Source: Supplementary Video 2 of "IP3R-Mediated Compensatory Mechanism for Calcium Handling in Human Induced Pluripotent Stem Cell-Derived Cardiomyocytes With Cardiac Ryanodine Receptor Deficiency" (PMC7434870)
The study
The authors use CRISPR/Cas9 to disrupt both copies of RYR2, the gene for the main calcium release channel of the sarcoplasmic reticulum in adult heart muscle cells, in human induced pluripotent stem cells (iPSCs). They test how its loss affects differentiation, survival and calcium handling of iPSC-derived cardiomyocytes.

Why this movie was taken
It shows one edited line, clone A5 (homozygous eight-nucleotide deletion in exon 99, giving a premature stop codon), at day 20 of a directed cardiac differentiation protocol (WNT modulation with CHIR99021, then IWP2). Companion movies show a second edited clone, A3, and unedited control cells at the same stage. Single panel, transmitted light, with no fluorescent marker described; the colour is not a reporter. No label, clock or scale bar is visible in the frames seen; frame interval, pixel size and playback speed are not stated. The clone is identified from the file number only. Whether filming was before or after the day 20 replating is not stated.

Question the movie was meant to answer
What movement, if any, does the culture of this edited line show at day 20, and where and with what timing?

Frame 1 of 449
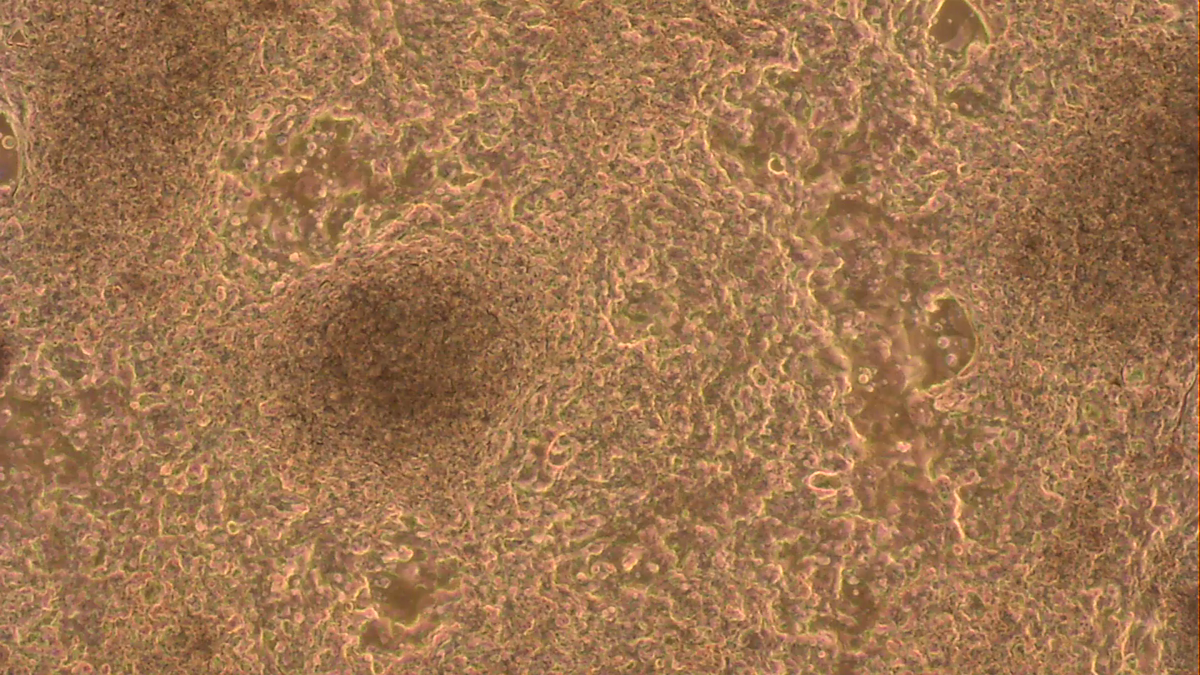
This is a human iPSC culture pushed toward heart muscle by switching WNT signalling on and then off, in a line whose two RYR2 copies carry a premature stop. In a normal cardiomyocyte-type cycle, the action potential opens L-type channels, the entering calcium opens RYR2, and the sarcoplasmic reticulum releases the larger store that drives the myofilaments; SERCA and the sodium-calcium exchanger then clear it and the cell relaxes. Exon 99 lies near the pore-forming end of the protein, so any truncated product probably cannot conduct. Other work suggests immature iPSC-cardiomyocytes lean heavily on calcium entry across the surface membrane, and some release through IP3 receptors, so contraction could survive without RYR2. The movie tests whether it does, and whether any beating is local or spread by gap junctions.

At this moment the cells form a crowded, largely continuous sheet that piles into thick, optically dense mounds, with one compact mound ringed by cells aligned around its flank. Between mounds the layer thins and opens into gaps holding small round bodies, probably detached or dying cells and debris. Such gaps can appear in any differentiation, so one field cannot tie them to RYR2 loss or rule that out. Morphology alone cannot identify the cardiomyocytes, and one frame cannot show beating.

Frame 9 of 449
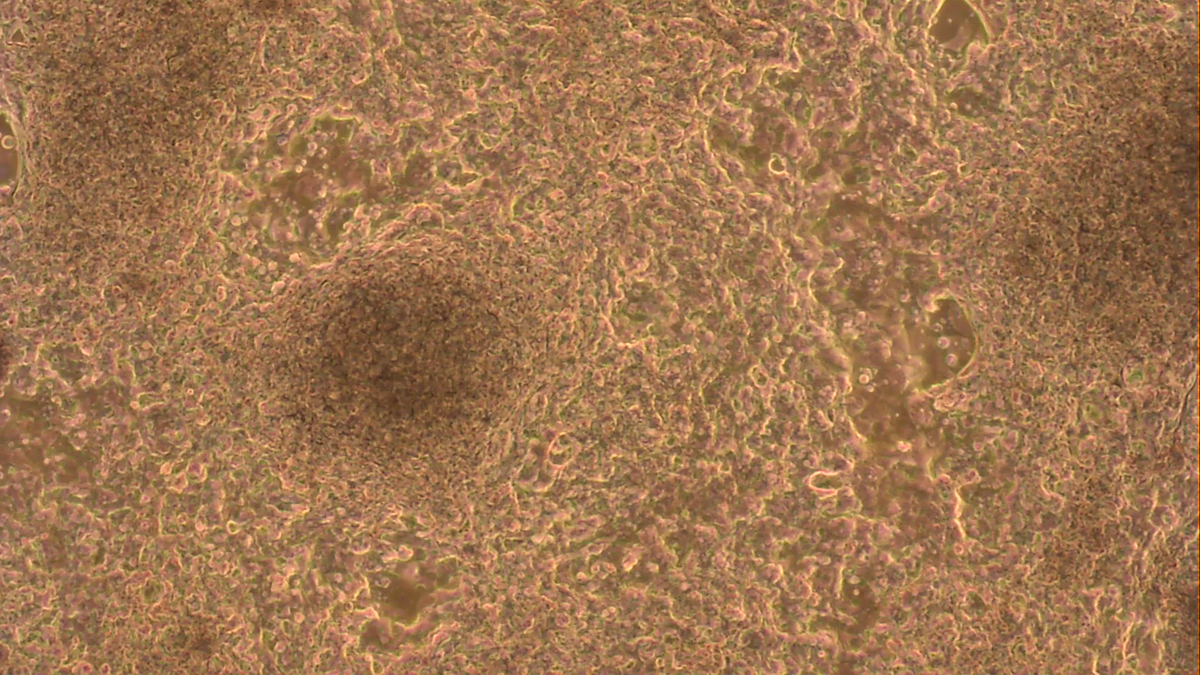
The edited culture is close to mechanical rest here, between contractions rather than in one. Over the first few frames the last trace of an earlier displacement fades from the sheet, as tissue finishing an elastic recoil would show, and by about frame 5 almost nothing moves. A very slow build then starts: the sheet at the far margin beyond the compact mound creeps outward, cells in the cell-poor strip edge the other way, toward the dense mass across it, and the mound between them stays nearly still. Each shift is only about a twentieth of a round body's width, but the opposed directions argue against drift of the whole dish.

A slow pull on both sides of a still centre suggests that tissue at the far margin and across the strip is taking up tension. A gradual calcium rise in pacing cells, a contraction starting outside the view, or sluggish elastic recovery could each do this. It is too small and slow to count as a beat, and transmitted light cannot show calcium.

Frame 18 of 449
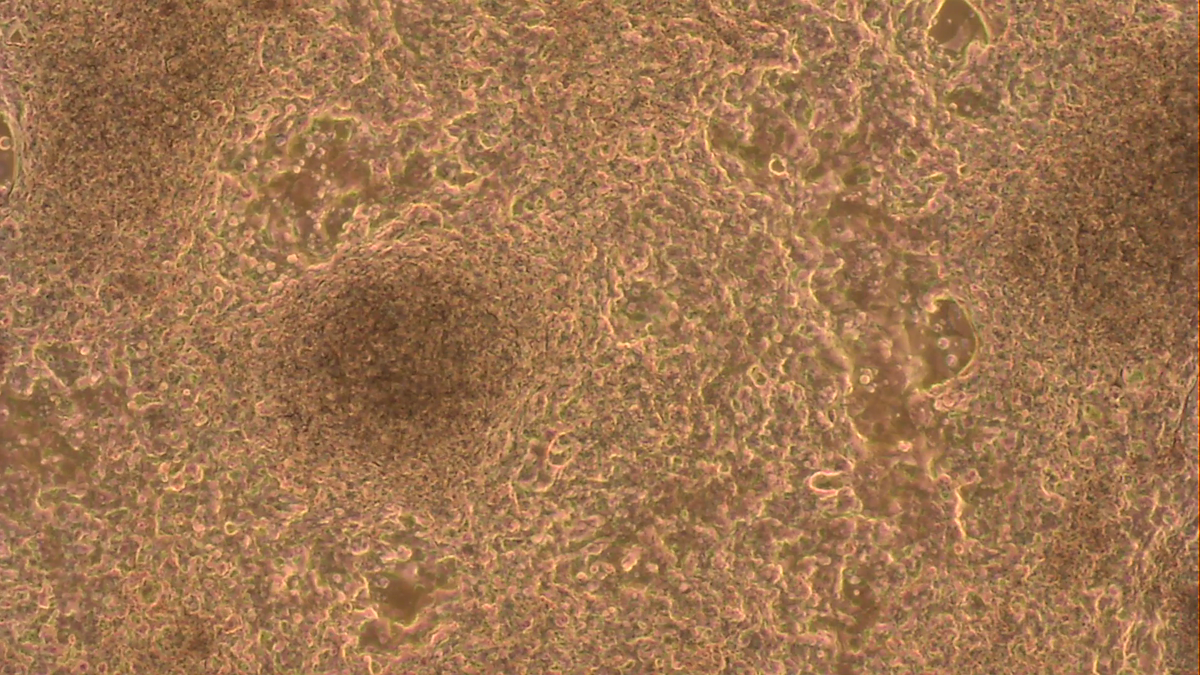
The edited tissue now contracts. The sheet at the far margin beyond the compact mound, which had been creeping outward, is pulled away from the mound in a quick stroke that is half complete by about frame 15 and close to its peak at frame 18. The shift is roughly a third of the width of the round body in the marginal gap, which is partly hidden. The stroke runs inward from the margin: the sheet nearer the mound and then the mound itself follow, less far, and the mound is stretched by nearly 2 percent in area.

A mound shortening by itself would draw its neighbours in and shrink. This one is dragged outward and stretched, so the active cells are probably at or beyond the far margin and the mound is largely their load. Across the strip, the tissue flanking the opposite dense mass slowly shortens by about 1 percent and draws the strip's cells slightly toward it, so the activity is not confined to one side. The return has not yet been seen, and the calcium source is not visible.

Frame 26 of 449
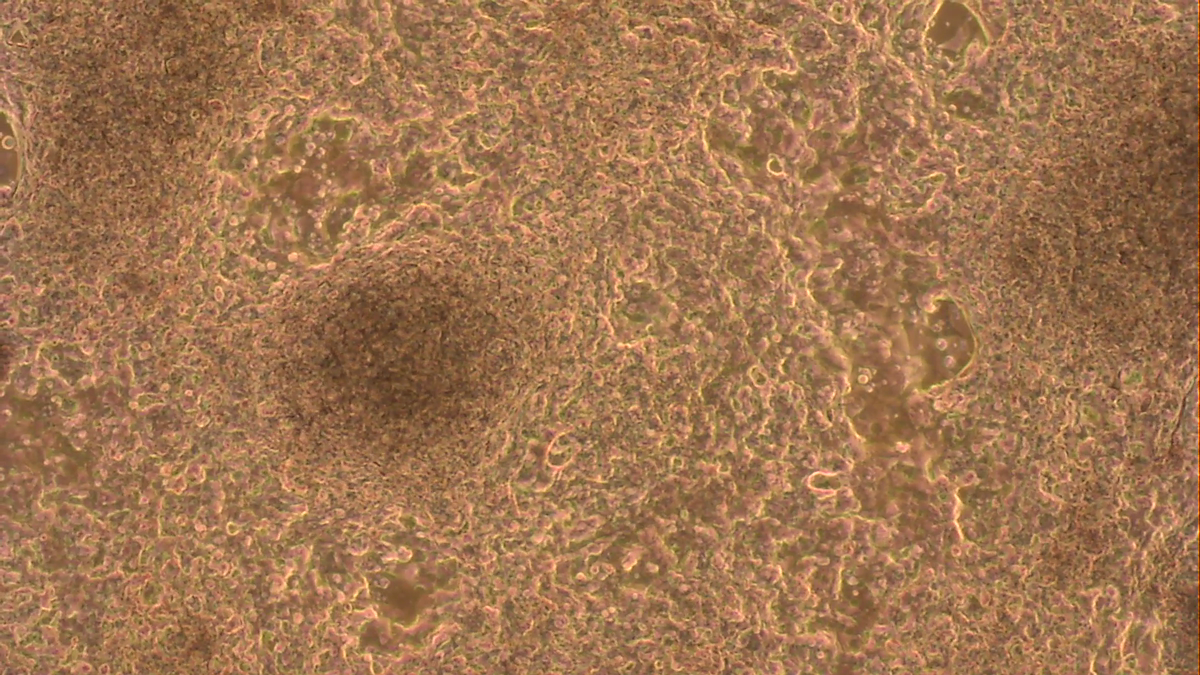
The contraction crosses the edited culture: the far margin relaxes while other regions take their turn. The sheet at the margin peaks at about frame 19 and is largely back by frame 26, with its round body and the dense patch lower down in view again. The compact mound peaks at about frame 21. The dense tissue beside the marginal gap, slightly stretched at frame 18, shortens by about 2 percent in area. The sheet joining the two sides past the end of the strip shortens by nearly 3 percent, and the dense mass across the strip swings toward it, reaching its peak near frame 26, about seven frames after the margin.

Stretch first and shortening later in the same patch is hard to get from passive recoil alone. It fits excitation passing from cell to cell, probably through gap junctions, so that each region contracts as the wave reaches it. Cells in the strip and the middle of the sheet move little and probably bear the pull passively. If functional RYR2 is missing, some other calcium route, perhaps L-type entry, supplies contraction on both sides.

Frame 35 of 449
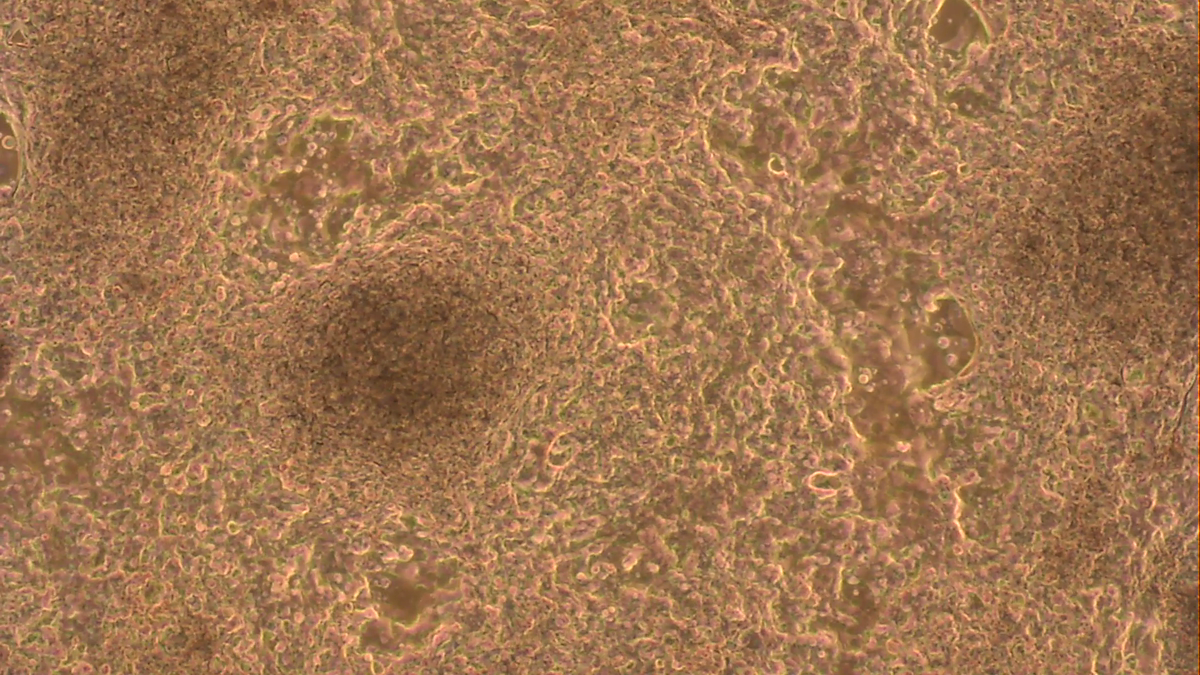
The edited culture relaxes, and the last region to contract is the last to let go. At the start of this interval the margin beyond the compact mound has already recoiled, but the dense mass across the strip and the sheet past the strip's end are still strongly displaced. Both then return, reaching about a third to half of their excursion by frame 30 and close to rest by frame 35. The mound loses its stretch, and the dense tissue beside the marginal gap lengthens again more slowly.

Ordered relaxation is what a travelling contraction should leave behind: cells that were activated late also clear their calcium late. The near-complete return on both sides means the myofilaments let go everywhere that moved, so extrusion by sodium-calcium exchange, uptake by SERCA, or both probably still work. It also rules out a held contraction. Only by about frame 35 is the whole field quiet. One complete excursion does not yet establish a rhythm.

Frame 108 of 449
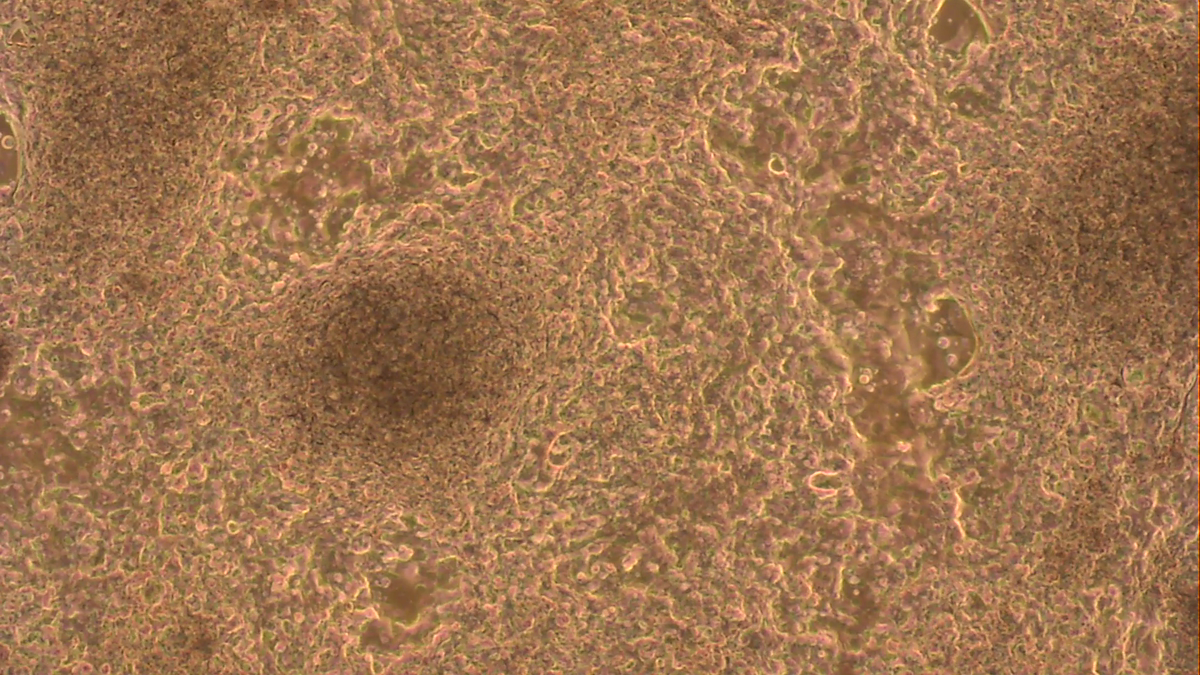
The edited tissue beats twice more in this interval, so the contraction is recurrent. The far margin is pulled outward with peaks near frames 52 and 85, and the dense mass across the strip follows each time about seven frames later, near frames 59 and 92. With the excursion that peaked near frame 19, three beats are now spaced about 33 frames apart, which already looks regular. Each repeats the same order: margin, sheet beside the mound, mound, sheet past the strip's end, opposite mass.

A fixed order suggests one leading site, probably at or beyond the far margin, and a conduction path that works every time. The mounds, sheet and gaps are otherwise unchanged, with no net creep or tearing, and by frame 108 the culture is again close to rest. Each cycle must both deliver calcium to the myofilaments and clear it. Without functional RYR2, L-type entry balanced by sodium-calcium exchange is a plausible route, perhaps with IP3-receptor release. How strong the beats are cannot be judged from this culture alone.

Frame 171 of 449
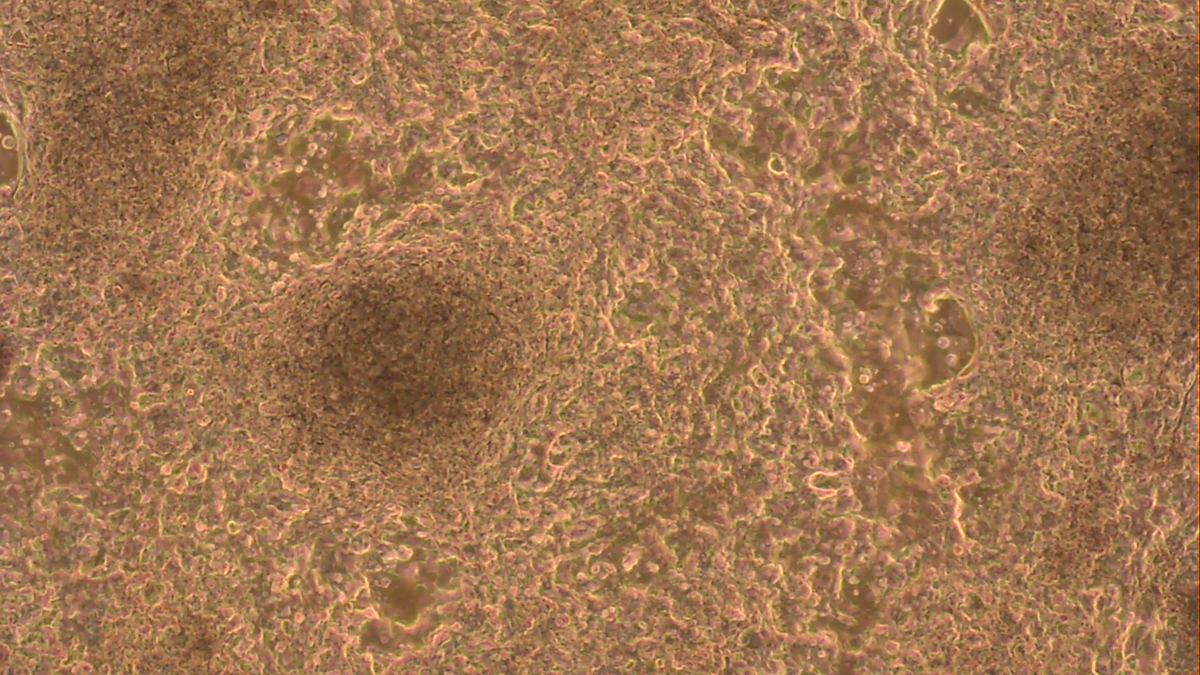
The edited tissue completes two more beats with its structure intact. The far margin peaks near frames 119 and 152 and the dense mass across the strip near frames 126 and 160, keeping the lag of about seven frames. By frame 171 both sides are back at rest, and the mounds, gaps and marginal dense patch lie where they were, so repeated loading causes no visible tearing, detachment or creep.

The timing and the strain agree on which half is active. The margin is strongly displaced for only about a quarter of each cycle, as expected if the outward stroke is contraction and the return is relaxation. The compact mound is stretched whenever its neighbours pull, so it behaves mostly as a load. The sheet is not simply passive: its dense part beside the marginal gap is stretched first and then shortens itself. A steady lag suggests that gap-junction coupling is reliable along this path. Recurrent, conducted beating in this edited line is now better supported, with calcium cleared well enough for relaxation each time, though its route stays unseen.

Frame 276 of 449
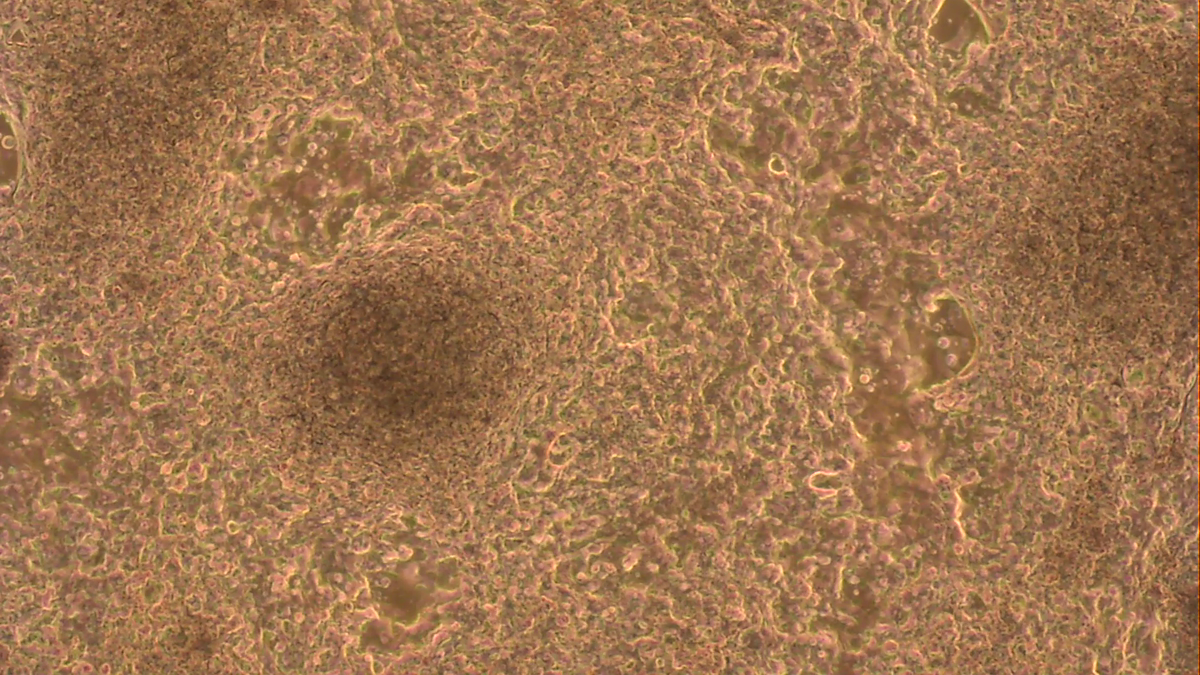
The edited tissue keeps its beat through three more cycles without visible fatigue. The far margin peaks near frames 186, 219 and 253, and the excursion is as large as in the early beats. The margin is strongly displaced for about a quarter of each cycle. The dense mass across the strip still follows about seven frames behind, so the contraction continues to involve both sides. The mounds, gaps and strip match their state at frame 171, and there is no progressive contracture of the kind sustained calcium overload might cause.

A steady interval without visible stimulation suggests the cells pace themselves. In other work, automaticity combines a membrane clock with a calcium clock, in which RYR2 release drives inward sodium-calcium exchange current. Mouse stem-cell-derived cardiomyocytes lacking RYR2 beat more slowly but do not stop; they still need sodium-calcium exchange, and blocking IP3 receptors slows them further [PMC6042741]. If RYR2 is truly absent here, the same mix of membrane currents and IP3 receptors probably sustains the rhythm.

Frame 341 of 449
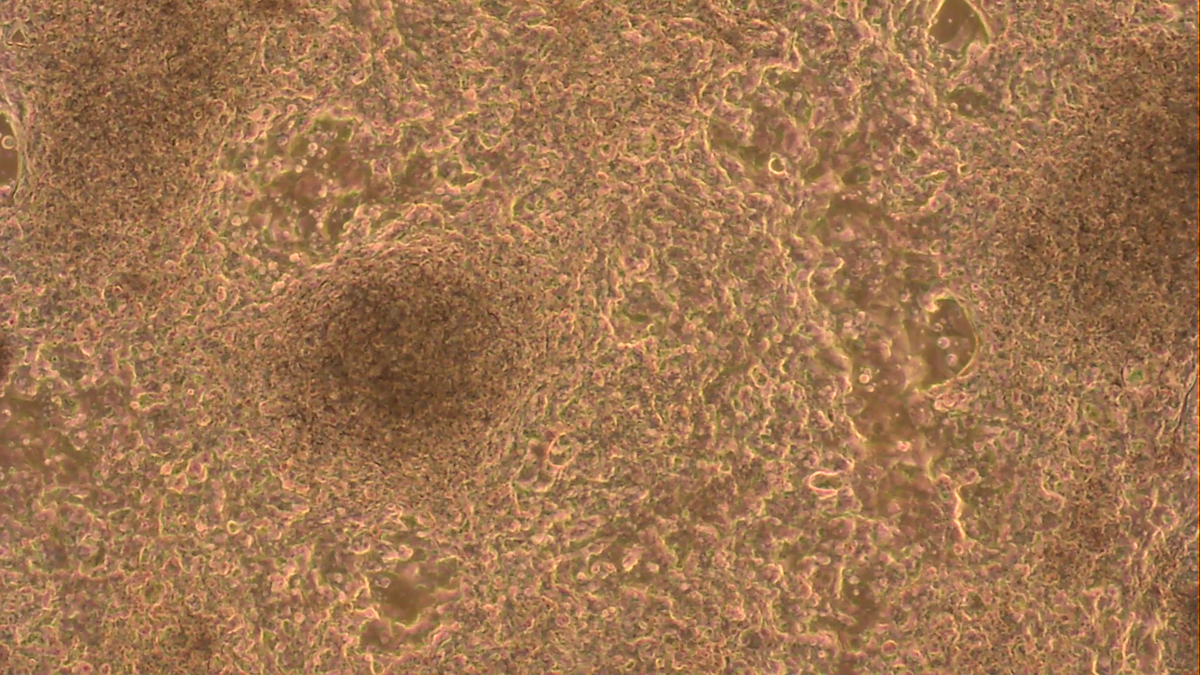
The edited tissue beats twice more, and the far margin shows the shape of a twitch. Its peaks fall near frames 286 and 320. Each starts with a slow outward creep, then a quick stroke of about five frames, and ends in a recoil that takes about as long. The dense mass across the strip rises later and more gradually, then recoils quickly. At the margin the recoil is thus no slower than the stroke, which gives no sign of delayed calcium clearance there. The creep before the stroke could reflect a slow diastolic calcium rise, or tissue outside the view contracting first.

The mounds, gaps and sheet match their state at frame 276, so each beat is still reversible. In other work, cardiomyocytes without RYR2 had smaller calcium transients that rose and decayed more slowly [PMC6042741]. Tissue movement is only an indirect readout of that, because neighbouring cells tug on one another, and without the frame rate the twitch cannot be called slow or fast in seconds.

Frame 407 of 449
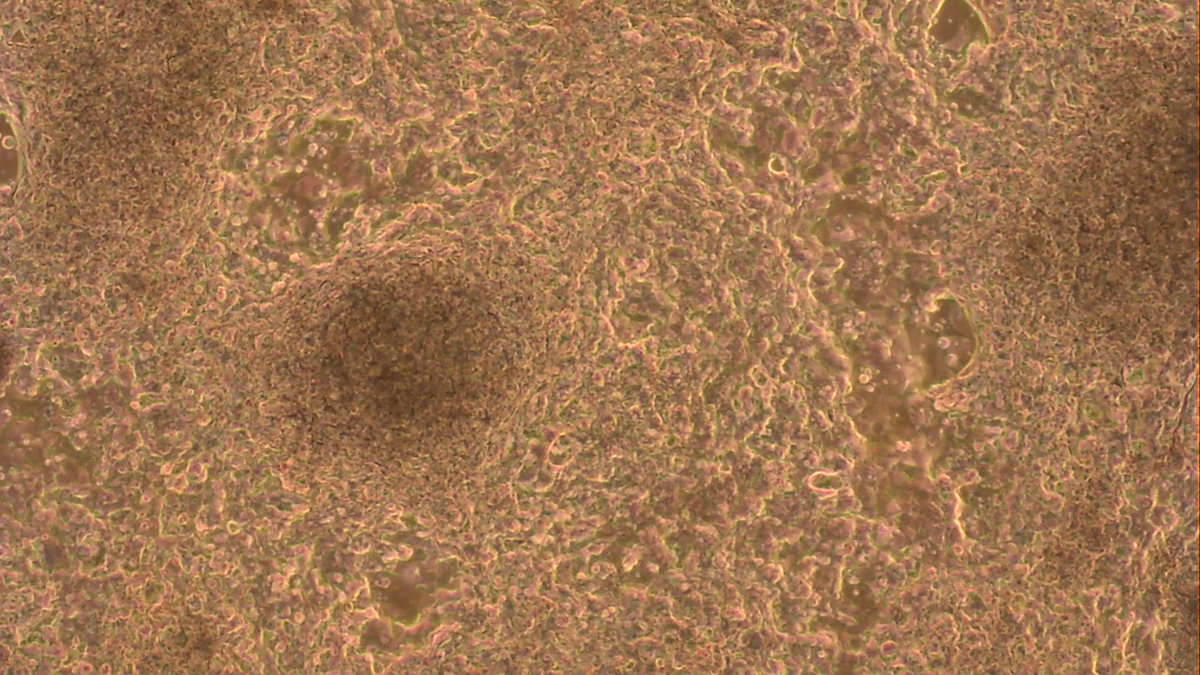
The edited tissue contracts and recovers twice more, with no visible fatigue or remodelling. The far margin peaks near frames 353 and 387 and the dense mass across the strip near frames 361 and 394, so the order and the lag of seven to eight frames are the same as in the first beats. By frame 407 the tissue is again close to its resting position. The excursions are nearly as large as at the start and the interval is still 33 to 34 frames.

Such constancy suggests that a stable pacing site keeps capturing the whole connected sheet, with no dropped or extra beats. Other RYR2 defects behave differently: human iPSC-cardiomyocytes whose RYR2 cannot respond to calcium kept beating, but arrhythmically [PMC11674951]. Full relaxation each time implies that calcium is removed between beats. Sodium-calcium exchange and SERCA could do this without RYR2, though SERCA would need another leak or release route, perhaps IP3 receptors, to keep the store from overfilling.

